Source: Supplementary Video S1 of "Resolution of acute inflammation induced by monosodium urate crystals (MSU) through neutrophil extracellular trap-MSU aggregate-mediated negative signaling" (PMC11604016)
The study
The authors use HL-60 cells differentiated with all-trans retinoic acid (dHL-60) as stand-ins for neutrophils, mix them with the needle-shaped monosodium urate (MSU) crystals that cause gout, and measure neutrophil extracellular traps (NETs, released DNA with attached proteins), cytokines and cell state.

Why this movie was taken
It is part of the basic time course of the cell-crystal interaction. Four panels show one field: top left, phase contrast; top right, SYTOX Green, for extracellular DNA, used to measure NET area; bottom left, CellTracker Red, loaded into viable cells before mixing to mark live-cell cytoplasm; bottom right, merge. The MSU dose is not given for the movie; the matching experiments used 200 µg/mL. The printed clock runs from 0 to 480 min; 17 frames suggest about 30 min per frame. Scale bar 100 µm (printed as µM).

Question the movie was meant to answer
When dHL-60 cells meet MSU crystals, what happens to the cells, the crystals and the extracellular DNA signal over 8 h, where and how fast?

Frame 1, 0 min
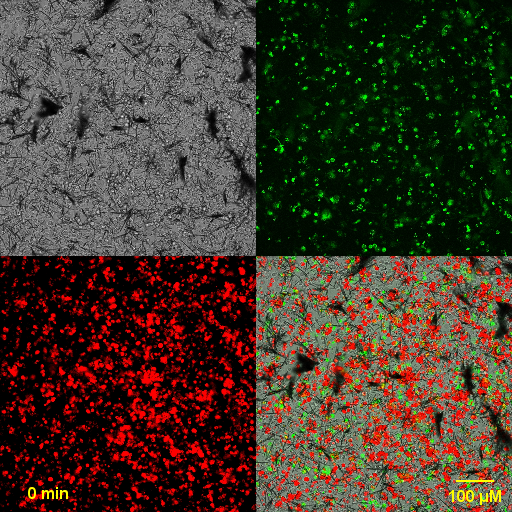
The system is a gout-like encounter in a dish: neutrophil-like dHL-60 cells lie among monosodium urate needles, nearly all of them still separate from one another. In other work, neutrophils bind and engulf urate crystals, and needles too long to swallow can damage their membranes. The cells may then make oxidants and cytokines, clump around crystals, or die and release chromatin as NETs. The movie asks which of these responses occur here, and whether DNA appears at the crystals or throughout the field.

At the start, most cells are viable enough to hold CellTracker in the cytoplasm, and they are spread across the field singly or in small clusters. Needles form a loose mat between them, with some already bundled into dense, dark sheaves; cells are not visibly concentrated around these.

SYTOX cannot cross an intact membrane, yet it already marks many compact, roughly cell-sized or smaller spots, no more often among dense crystals than elsewhere. About half stand clear of CellTracker and are probably cells that died during differentiation or handling. The rest overlie it slightly more often than this crowding predicts, so some cells may be permeable but not yet emptied of dye; very early crystal injury is possible, since mixing must precede the first image. Few spots have the spread or stringy form expected of NETs, so this signal is a baseline of permeable cells and DNA debris, against which later release must be judged.

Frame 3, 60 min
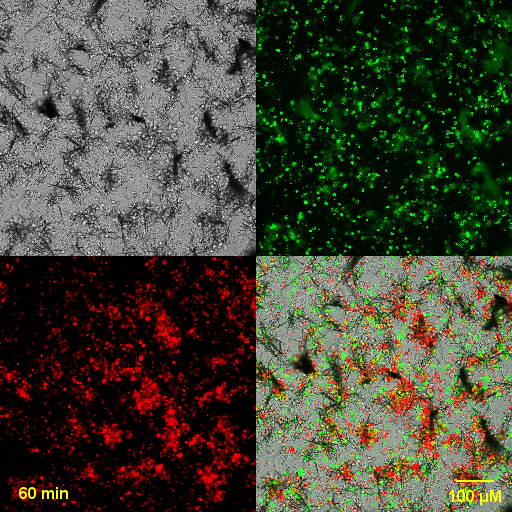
The cells and needles are drawing together into mixed aggregates. By 30 min CellTracker-labelled cells are bunching, and by 60 min several clumps roughly 50-100 µm across sit on crystal tufts. The even needle mat has broken up, leaving crystal-poor gaps. The big sheaves shift by unequal amounts, from almost nothing to about 30 µm, so a uniform drift does not explain this. Probably the dHL-60 cells crawl, grip needles and each other, and haul the loose crystals inward; passive sticking could contribute.

CellTracker is weaker and more finely divided, most clearly in cells outside the clumps. Some cells may be shrinking or leaking dye through damaged membranes, though bleaching or a focus change could also dim them.

SYTOX spots become about half again as numerous, nearly all of that by 30 min, and the rise includes the crystal-poor gaps rather than favouring the clumps. Because CellTracker falls as SYTOX spots appear, early loss of membrane integrity in cells across the field is likely, from handling, loose needles or both. Soft SYTOX haze is also growing around crystal masses, but it may be out-of-focus signal or DNA collected there. Most signal is still compact, so aggregation is clear by 1 h while NET release is not.

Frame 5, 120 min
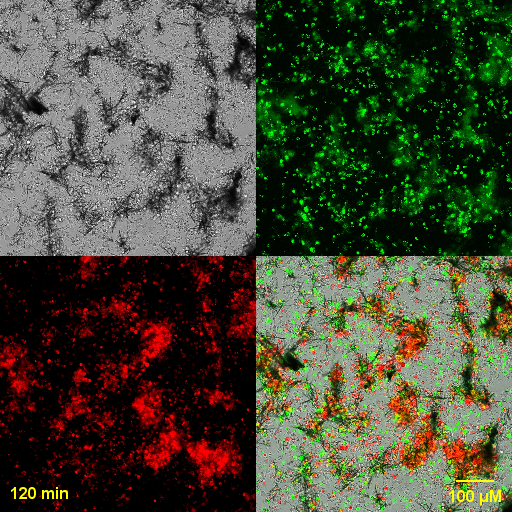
The cell-crystal aggregates are now merging and compacting, so the field is separating into dense islands and nearly crystal-free gaps. The largest CellTracker-rich clump, beside a big sheaf, is already roughly 130 µm across by 90 min, and by 120 min it brightens and meets its neighbour. One large sheaf that had held its place now shifts about 30 µm toward a growing cell mass at the field's edge. Cells gripping several needles and contracting or crawling together could produce that pull, although settling and sticky, entangled crystals may help.

CellTracker is now three to four times denser in the islands than outside, but SYTOX is concentrated there almost as strongly, about threefold. Labelled cells and compact SYTOX-positive cells also remain about equally common in the gaps. Living cells are therefore gathering, yet permeable cells are swept or stuck in with them, so recruitment by active crawling cannot be told from hauling or adhesion by this contrast.

The SYTOX haze has broadened and now largely follows the aggregates. DNA may be leaking and lodging there, but CellTracker is blurred in the same thick clumps, so out-of-focus dead cells remain a strong alternative. Clear NET strands are still not resolved.

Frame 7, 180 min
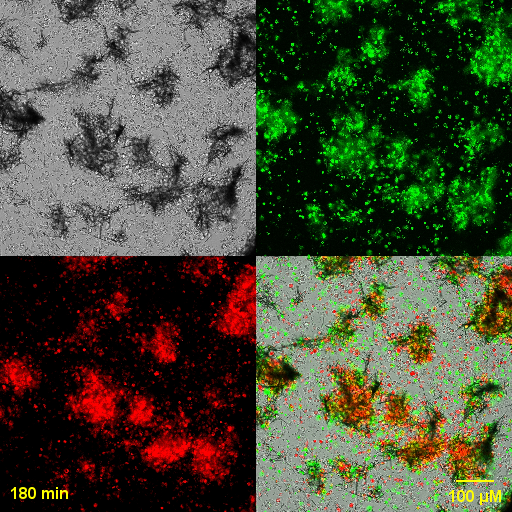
The living cells and crystals are now contracting into separate, compact islands, and traction looks more likely than settling. The scattered tufts left of centre fuse into one mass about 150 µm across, while a small dark sheaf moves steadily toward it, about 30 µm in each half hour. Needles leading to the sheaf at the left edge straighten into a narrow bridge, as if under tension. Probably, actomyosin forces from many attached cells pull on the interlocked needles, although crystal entanglement helps transmit them.

CellTracker brightens and spreads within this new mass, which fits viable cells packing together. The mid-right sheaf differs: its CellTracker patch fades while SYTOX persists, so cells there may have died, leaked dye or left.

SYTOX is now stronger and outlines the islands more sharply. Dead cells gathered with the crystals, new permeabilization and DNA trapped on needles could all contribute. The granular signal still lacks clear strands, so crystal-associated DNA is plausible but NET release remains unproven.

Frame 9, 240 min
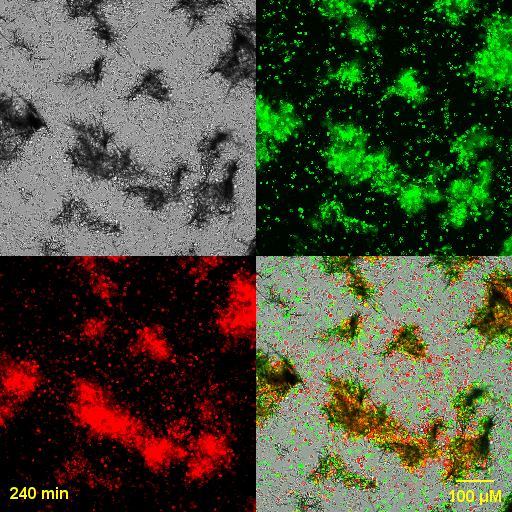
The aggregates are now pulling one another together, and the joining goes fastest late in the interval. At 210 min the central mass, its smaller neighbour and the island below are still distinct; by 240 min they form a nearly continuous CellTracker-rich band about 350 µm long. The needle bridge to the left-edge sheaf is gone by 210 min, and one of the clumps beyond it then joins the mass at the top edge. Probably the bridge broke or was reeled in as cells on rival islands pulled against each other, with entangled needles acting as cables.

SYTOX and CellTracker brighten together, each by nearly a fifth over the whole field. Gathering from the gaps cannot supply this, because SYTOX there hardly falls any more. CellTracker was loaded before mixing, so its rise suggests that labelled cells arrive from outside or above the plane, or simply show up better; SYTOX-bearing material could do the same. However, a separate island right of centre shrinks by about a tenth in area yet gains about 20% SYTOX and only 10% CellTracker, so new permeabilization or DNA release is plausible there. SYTOX is smoother in the band, but NET strands remain unresolved. A faint CellTracker patch returns at the mid-right sheaf, so its earlier fading was not simply the death of all its cells.

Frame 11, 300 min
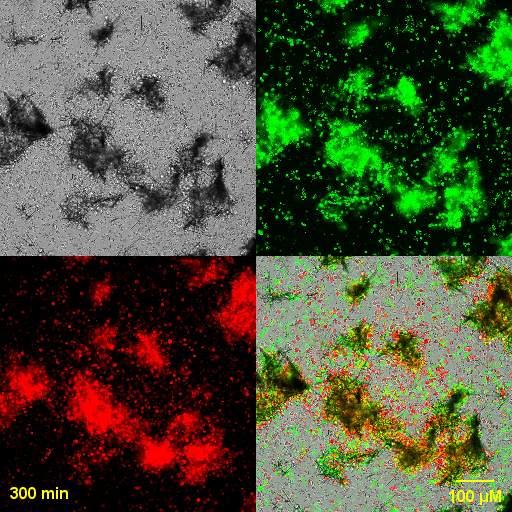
The aggregates are now in a tug-of-war: some links tighten while others thin or break. The mid-right sheaf moves roughly 45 µm toward the lower islands, nearly all after 270 min, and becomes linked to them by a cell-rich column, where CellTracker strengthens by 300 min. The left-edge sheaf advances about 30 µm toward the central mass, and the lower-left tuft swings one end up toward the same group. These movements converge from different sides, which argues against drift and favours local pulling, probably by contractile cells gripping entangled needles.

The central band loosens: by 270 min its CellTracker-rich neck thins as the central mass rounds up. The clump joined to the top-edge mass also separates and compacts.

SYTOX stays concentrated in the islands and follows their movement. It rises by about a sixth over the field without emptying the gaps, so redistribution of cells already in view is not enough: material is arriving, or cells in the islands are newly permeable or releasing DNA. CellTracker rises almost as much, including in the gaps, which keeps arrival a strong alternative; no resolved strands show new NET release.

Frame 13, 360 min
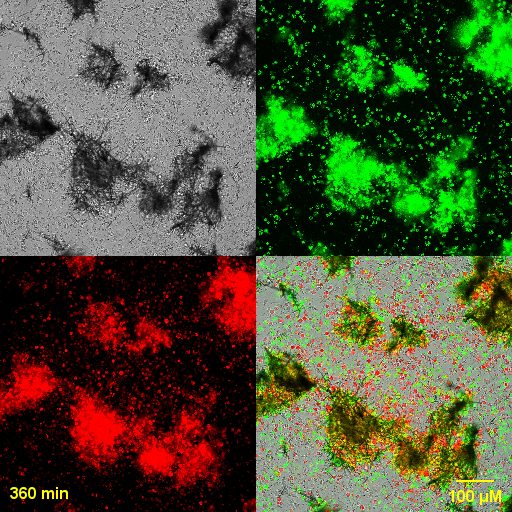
The cells and crystals are now coarsening into fewer, larger aggregates, with small tufts captured by neighbours. By 330 min the small dark clump above the central mass has joined the tuft beneath it as an elongated body, which rounds up to about 120 µm by 360 min; the top-edge clump also fuses with the mass at the right edge. The lower-left tuft is still separate at 330 min, but is absorbed by 360 min as the central mass extends toward it. This looks like mutual pulling, probably by contractile cells on shared needles. Thin needles again bridge the left-edge sheaf to the central mass.

The absorbed tuft was SYTOX-rich and CellTracker-poor, so its arrival enlarges the central SYTOX area without requiring new DNA release. In the gaps, many SYTOX spots stay compact, some ring-like or lobed, probably permeable cells with retained nuclei rather than spread NETs. DNA release inside the thick aggregates remains possible but unresolved.

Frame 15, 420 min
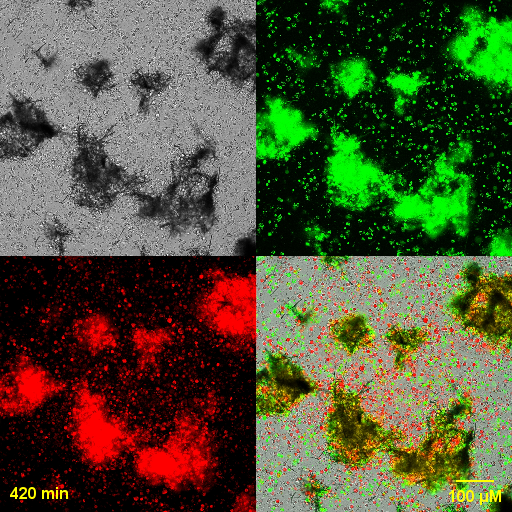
The cell-crystal islands are now tightening internally faster than they join one another. The island above the central mass shrinks from about 115 to 90 µm across and darkens, mostly by 390 min. The rounded lower clump and the mid-right sheaf consolidate into one CellTracker-rich mass about 200 µm wide. The connection from this mass to the central one narrows, and the bridge to the left-edge sheaf thins to a few needles. Probably, contractile cells shorten each crystal network until weak links stretch. A loose needle bundle at upper left curls and moves about 80 µm toward the compacting island, mostly after 390 min; this is consistent with reeling-in, though no connection is resolved.

In the shrinking island, SYTOX becomes smoother and denser while its summed signal stays level, so tighter packing can explain the change there without new DNA release, although the brightest parts are saturated. Across the field SYTOX still rises about 7%, matched by CellTracker.

In the gaps, CellTracker-positive cells are not being used up: they become about 15% more numerous, while compact SYTOX spots persist. More labelled cells may be settling, arriving or leaving the islands, so at 7 h recruitment does not empty the gaps, and there is no clear field-wide NET spread. SYTOX-bearing tufts near the bottom edge seem to move in from outside, adding area without proving local release.

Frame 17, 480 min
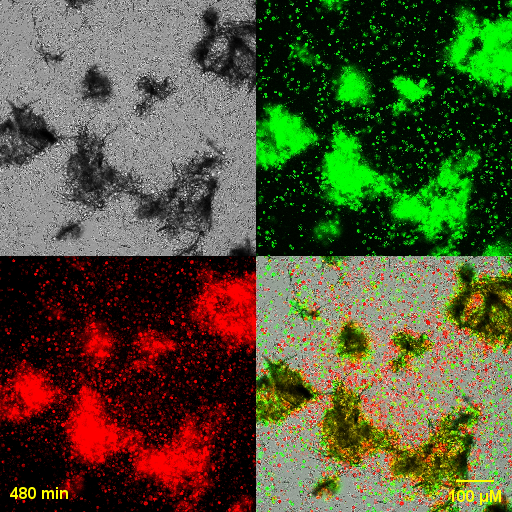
The islands have nearly settled at 8 h: the largest have almost stopped joining, and the small ones tighten only slowly. The island above the central mass loses under a tenth of its area, ending near 85 µm across; it shifts about 25 µm toward that mass, but neighbouring islands move 15-20 µm the same way, so this need not be a pull. The loose tuft at lower left flattens by 450 min, then condenses into a dark body about 70 µm long; its SYTOX area becomes more compact too, as gathering alone would predict. A tuft entering from the bottom edge reaches the lower mass, adding cells and crystals. Needle links to the left-edge sheaf and the lower mass persist, so probably the pull on the big networks is now nearly balanced, or their cells are weakening.

CellTracker loses a little of its brightest core in the lower and right-edge masses, but averaged over each region it holds or rises, so general dye loss or death is not shown; SYTOX at the right edge rises about a tenth. Labelled cells grow about 15% more numerous in the gaps, most densely near the islands, as if cells were arriving, settling or leaving aggregates. Overall, cell-crystal aggregation is clear within an hour and continues for 8 h; SYTOX signal concentrates at crystals. Strands are never resolved, though in other work NETs on urate can form dense DNA clusters on the crystals (PMC3432456).

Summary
The dHL-60 cells and urate crystals turn a dispersed mixture into a few dense islands. At 0 min, CellTracker-positive cells lie among a loose needle mat, and SYTOX already marks many compact, permeable cells or debris; these spots rise by about half within 30 min, across the field. By 60 min mixed clumps have formed; by 120 min they are separating from crystal-poor gaps. From 120 to 240 min cells and needles gather into larger masses, including a central band about 350 µm long. From 240 to 360 min links tighten, thin and re-form, and small tufts are absorbed. From 360 to 480 min small islands compact, mainly early, while the largest nearly stop joining. Converging movements and taut needle bridges suggest that cells pull on interlocked crystals, though neither cell forces nor cytoskeleton were measured. SYTOX haze follows the aggregates by 120 min and becomes intense and nearly continuous there by 480 min. Total SYTOX rises at least 3.5-fold. Gathering from the gaps can supply part of this until about 180 min; afterwards the gaps no longer lose SYTOX, so arriving cells, fresh permeabilization, trapped DNA or NETs must add it.

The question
The movie answers this partly. It is clear for cells and crystals: they co-aggregate within 60 min, form islands by 120 min, and consolidate through 240 and 360 min, slowing by 480 min. It is also clear where SYTOX accumulates: compact spots throughout at 0 min, then steadily brighter signal over crystal-rich islands, while compact spots persist in the gaps. It does not settle how much is NET DNA. After 180 min pre-loaded CellTracker rises as steeply as SYTOX, about 1.7-fold, so arrival, settling or easier detection could raise both; yet one isolated island gains SYTOX faster than CellTracker from 150 to 240 min without growing. The islands are thick and end partly saturated, and SYTOX also stains permeable dead cells. Lack of strands does not exclude NETs: elsewhere granulocytes formed dense DNA-crystal clusters within 2 h (PMC3432456), and 0.2 mg/mL urate gave crystal-NET aggregates in human neutrophils at 2 h (PMC5670218). Crystal-associated NETs remain plausible, but their onset and rate cannot be read here, and without a crystal-free control the crystals' causal role is untested.

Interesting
First, crystal networks behave as if under tension, with needles bridging islands at 360 and 480 min. Cells may use needles as cables, compacting crystals perhaps as in a tophus. I am moderately confident of pulling, less of its mechanism. Test with blebbistatin or latrunculin, killed cells and tracked beads.

Second, the right-edge mass encloses a crystal-poor, SYTOX-poor pocket after the top-edge clump closes on it at about 330 min. At 480 min SYTOX there is about a sixth of the surrounding level but CellTracker about two thirds. It is probably a trapped gap that holds or gains viable cells; whether it shelters them is a guess. My confidence is low to moderate, because signal overlaps in depth. Test with confocal stacks and an independent viability dye.

Third, CellTracker-positive cells between islands do not run out: their density falls until about 180 min, then rises about 1.8-fold by 480 min. Late settling, arrival from outside or release from islands could do this, as could easier detection; compact SYTOX-positive cells also persist, suggesting that permeabilization need not spread DNA. I am confident of the rise in labelled spots, unsure of its cause. Test by tracking cells at short intervals with CD11b staining, varying crystal dose, and staining for citrullinated histone and elastase with DNase controls.

